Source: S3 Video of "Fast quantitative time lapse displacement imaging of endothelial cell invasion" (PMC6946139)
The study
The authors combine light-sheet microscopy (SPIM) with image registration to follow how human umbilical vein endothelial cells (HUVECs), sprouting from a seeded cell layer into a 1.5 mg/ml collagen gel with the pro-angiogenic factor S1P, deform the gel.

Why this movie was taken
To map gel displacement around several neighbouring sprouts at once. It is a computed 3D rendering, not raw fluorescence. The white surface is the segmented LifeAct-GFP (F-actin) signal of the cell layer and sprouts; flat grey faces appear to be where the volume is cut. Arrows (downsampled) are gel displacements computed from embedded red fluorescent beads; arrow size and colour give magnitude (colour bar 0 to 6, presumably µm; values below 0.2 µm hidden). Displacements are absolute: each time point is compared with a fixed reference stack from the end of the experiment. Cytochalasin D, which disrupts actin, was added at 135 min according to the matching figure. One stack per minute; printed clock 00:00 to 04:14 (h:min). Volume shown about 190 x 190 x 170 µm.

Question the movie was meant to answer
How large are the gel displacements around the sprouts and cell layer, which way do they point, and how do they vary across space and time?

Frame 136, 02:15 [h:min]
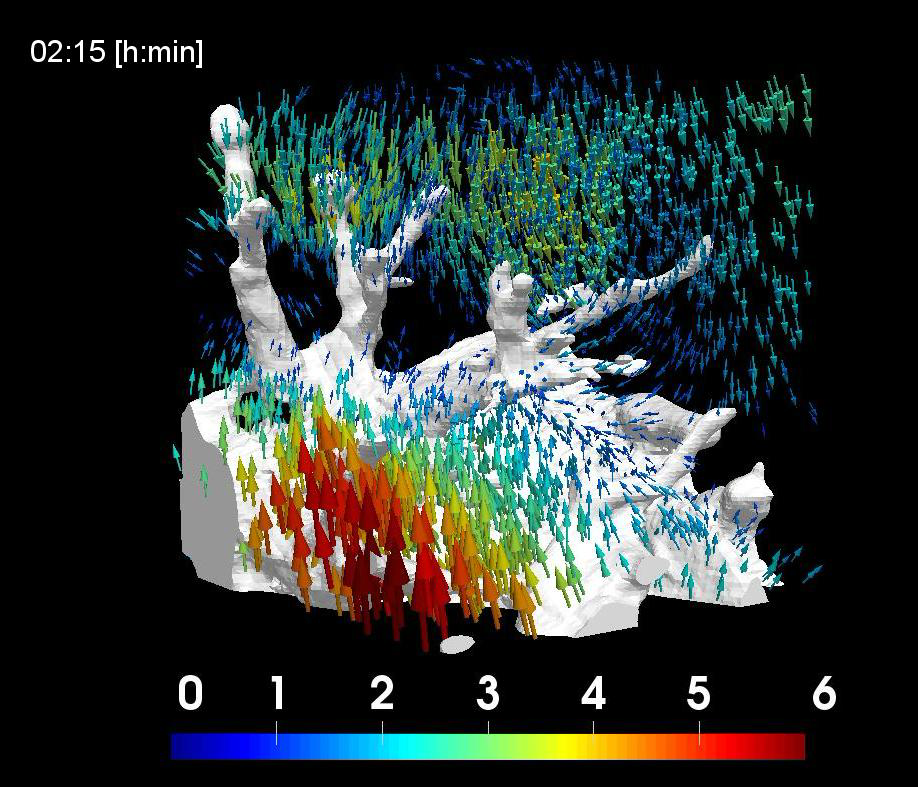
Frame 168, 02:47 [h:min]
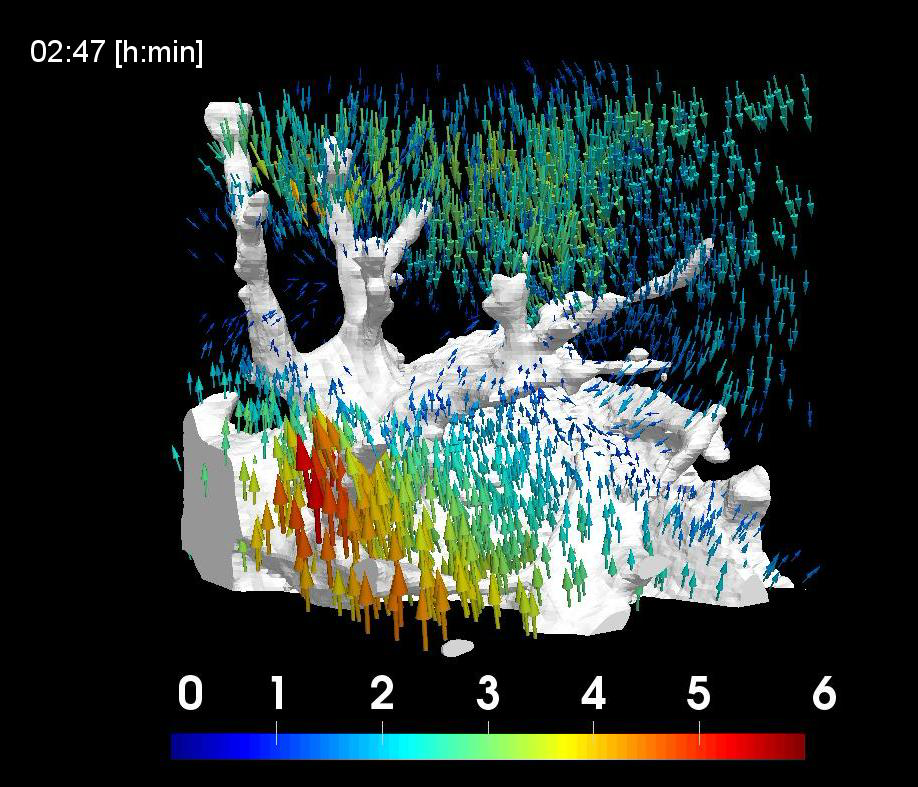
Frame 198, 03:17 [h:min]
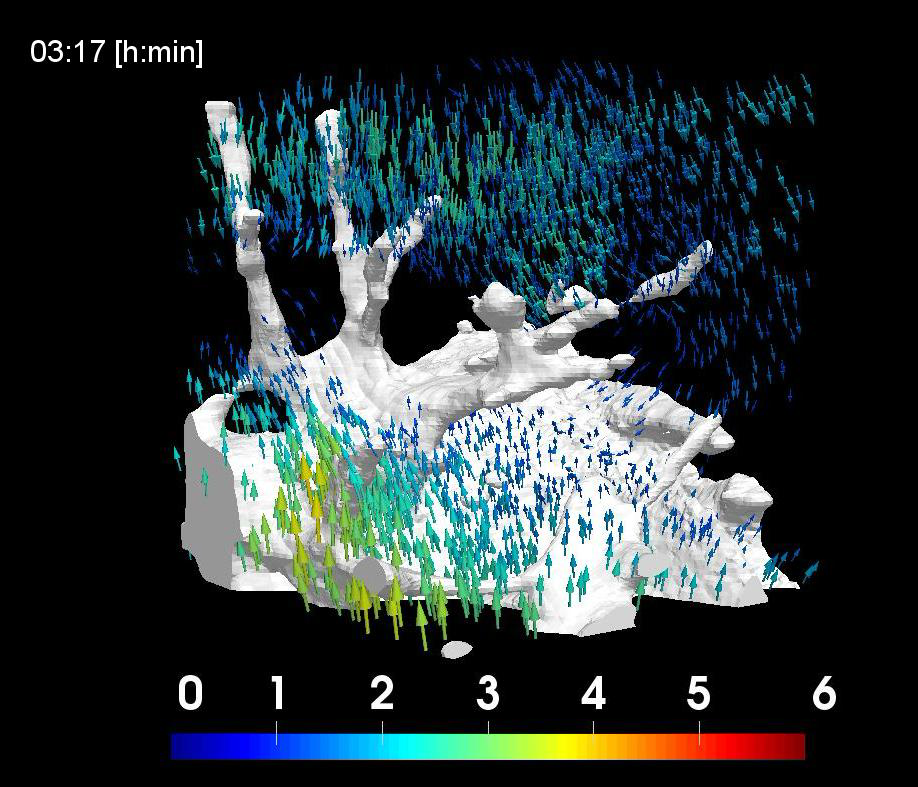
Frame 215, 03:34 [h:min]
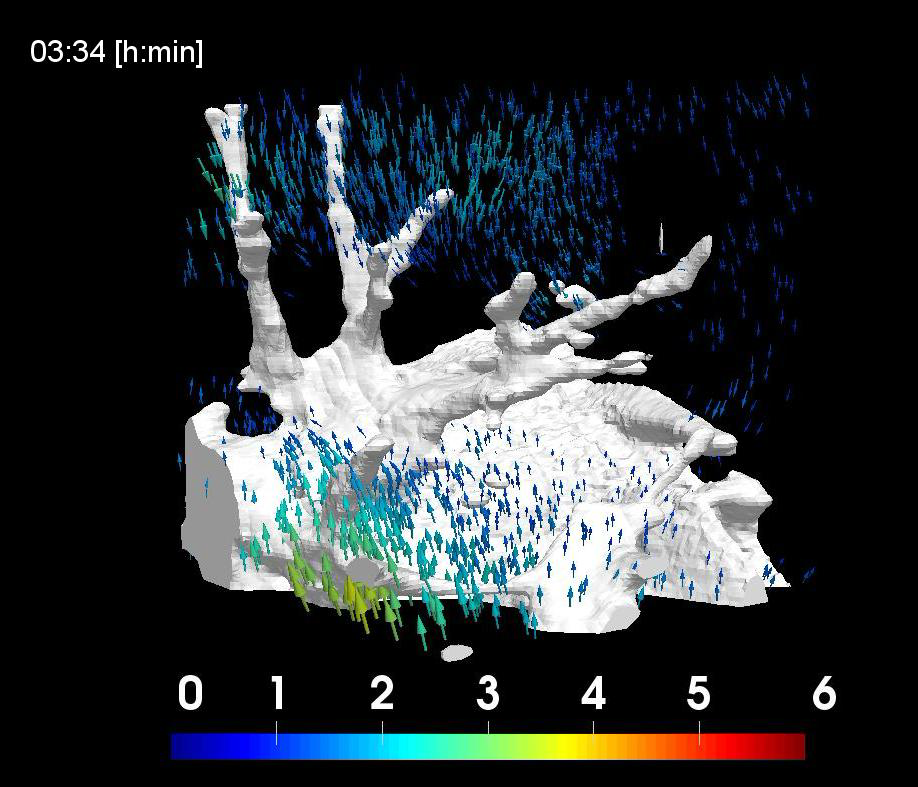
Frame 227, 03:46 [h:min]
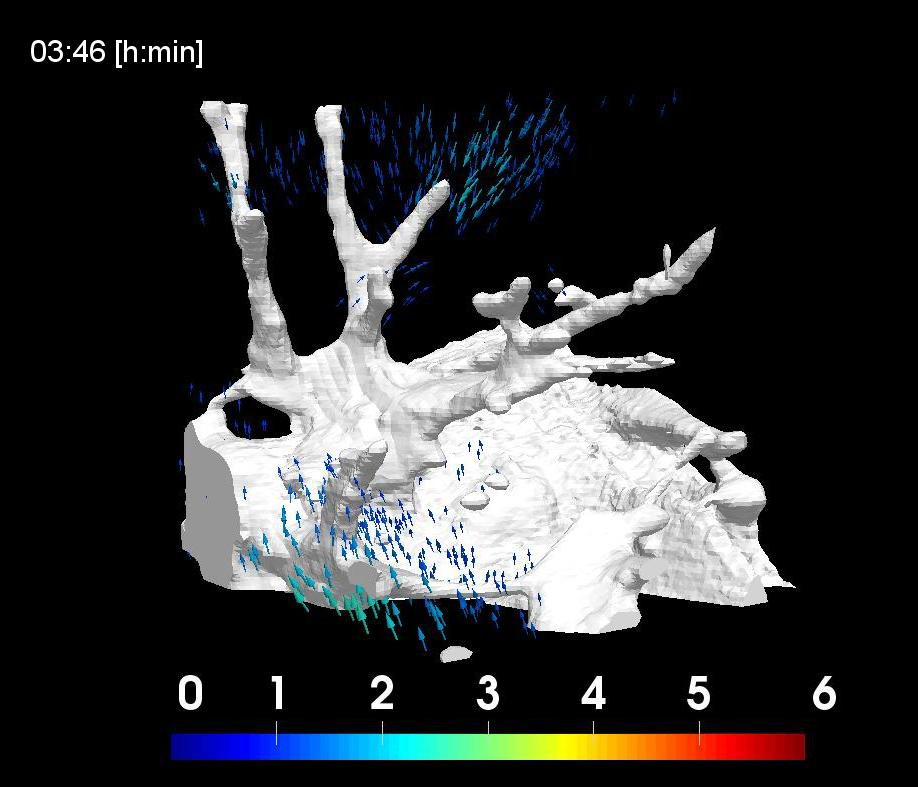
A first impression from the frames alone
A sprout keeps lengthening while gel displacement falls after cytochalasin D is due. Seen: from 02:15 the slender sprout's main tip advances until it meets the top of the volume by about 03:30. Inward displacement around it falls from roughly 3-4 to 1-2 over the same period. Established: cytochalasin D caps filament barbed ends and normally suppresses actin-driven protrusion. Inference: at this effective dose, traction may be lost before protrusion is. Alternatively, loss of tension lets the sprout stretch out, or microtubules drive the advance. The advance is much larger than the change in gel displacement, so passive carriage by the gel is unlikely. A changing segmentation threshold could still lengthen the surface.

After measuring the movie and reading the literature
Sprout growth mostly precedes the drug's measured effect
A blood-vessel sprout keeps growing for about an hour after an actin-blocking drug is added, mostly before the gel clearly relaxes and within the time the authors expect the drug to need, so the movie does not show that growth outlasts loss of pulling.

The first reader saw a slender endothelial sprout lengthen after cytochalasin D was due while the gel relaxed, and inferred that pulling is lost before protrusion. The tests that would decide this cannot be run here: there is no vehicle control, no local drug level and no 3D tip track, and the tip leaves the volume near 200 min. The evidence is one sprout, plus one independent sprout in S1.

The lengthening is real. In the arrow-free rendering (S5) the tip climbs 58 pixels, roughly 16 um in projection, between 135 and 195 min. Landmarks are still and silhouette area does not grow. But the tip was already advancing at about 0.5 pixel per minute, and the lobe that advances budded beside the old tip at about 124-130 min, before the drug.

Tip displacement fell from about 4.4 to 3.5 um before addition, eased to a 2.75 um plateau, and dropped steeply only from about 200 min. The cell layer's main drop fits at 193 min. The authors' own calibration predicts relaxation about an hour after addition, 195 min here. A side protrusion of the same sprout stays long until about 206 min and then retracts (Fig 2g).

In S1, raw LifeAct with drug at 15 min, the tip gains about 25 um and stops at about 93 min.

Several measurements go the other way. Tip speed about doubles after 135 min, though with a jump at addition and a tip turning upright, so projection may contribute (inference). The layer first falls below baseline at 174 min and the neighbour's tip displacement breaks at 176 min, while this tip gains about 4 um more. A fixed window on the sprout falls throughout, partly because the advancing tip carries the peak upward (inference). In S1 actin granularity rises from 50-52 min, yet the tip gains about 13 um more before stopping. Growth therefore mostly, but not demonstrably entirely, precedes drug action.

I rate ordinary growth until the drug reaches an effective level at about 70%, and partial dosing that weakens pulling before advance at about 15-18%. The nearest opened precedent for invasion under actin inhibition is in zebrafish (PMC11841990), where inhibition was effective; this movie does not test that. The source paper supplies the delay but analyses this sprout's drug response only from 200 min. What remains is a description of tip growth during a known delay, of low interest.

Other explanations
1. Partial dose: rising drug weakens pulling (and alters actin) before it stops advance (about 0.18). For: early layer drop at 174 min, neighbour at 176 min, S1 granularity at 50-52 min before the stop at 93 min. Against: tip displacement fell 4.4 to 3.5 um before the drug and then held a plateau until about 200 min; granularity has no untreated control and varies with focus.
2. Passive lengthening by gel recoil or lost tension (about 0.06 as main cause; may add the last few um). For: displacement points inward, so release moves gel outward. Against: about 16 um of advance against about 0.7 um change at the tip in the same hour; starts before the drug.
3. Microtubule or hydrostatic advance without actin (about 0.03). For: precedent for hydrostatic advance. Against: 1 of 1 uncensored tip (S1) stops.
4. Segmentation threshold (about 0.03). The mask uses Otsu. Against: silhouette area flat to falling, sprout narrows; S1 raw signal behaves alike.

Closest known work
PMC6946139 (opened): same experiment. Same: diffusion delay and later relaxation. Differs: main-tip growth during the delay is not described; that timing description is all that is left as new.
PMC11841990 (opened, passages): zebrafish endothelial cells still migrate, more slowly, under low-dose Latrunculin B, helped by aquaporin-driven hydrostatic pressure; cites Phng 2013. Nearest precedent for the first reader's idea; there actin inhibition was effective (filopodia suppressed), here it is not shown to be.
PMC7345655 (opened, passages): volumetric displacement around endothelial sprouts in collagen; passages returned say nothing about cytochalasin.
PMC4847871 (abstract only): fibroblasts in cytochalasin B for 72 h form long protrusions; other drug, cell and timescale.
PMC11711618 (abstract only): 3D traction microscopy of BMPR2-deficient endothelial cells.

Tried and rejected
Drift: fixed landmarks do not move. Segmentation growth: area flat to falling. First tracking scripts failed on a missing module. A tip box from y=100 px clipped the tip; redone from y=80. In S1, crops at y=60 and y=38 clipped the tip; redone from y=31; its final position is close to that limit, but unmasked views show it at rest. My first claim that all growth precedes any drug effect: weakened by a check and narrowed. Thick neighbour: near the ceiling by 135 min, unusable for growth. Right-hand tip: no advance. Tip speed in 10-15 min bins after 136 min is irregular (1.2, 0.9, 1.64, 0.05, 1.19, 0.25 px/min), so no smooth slowing can be claimed. Colour decoding is coarse and saturates.

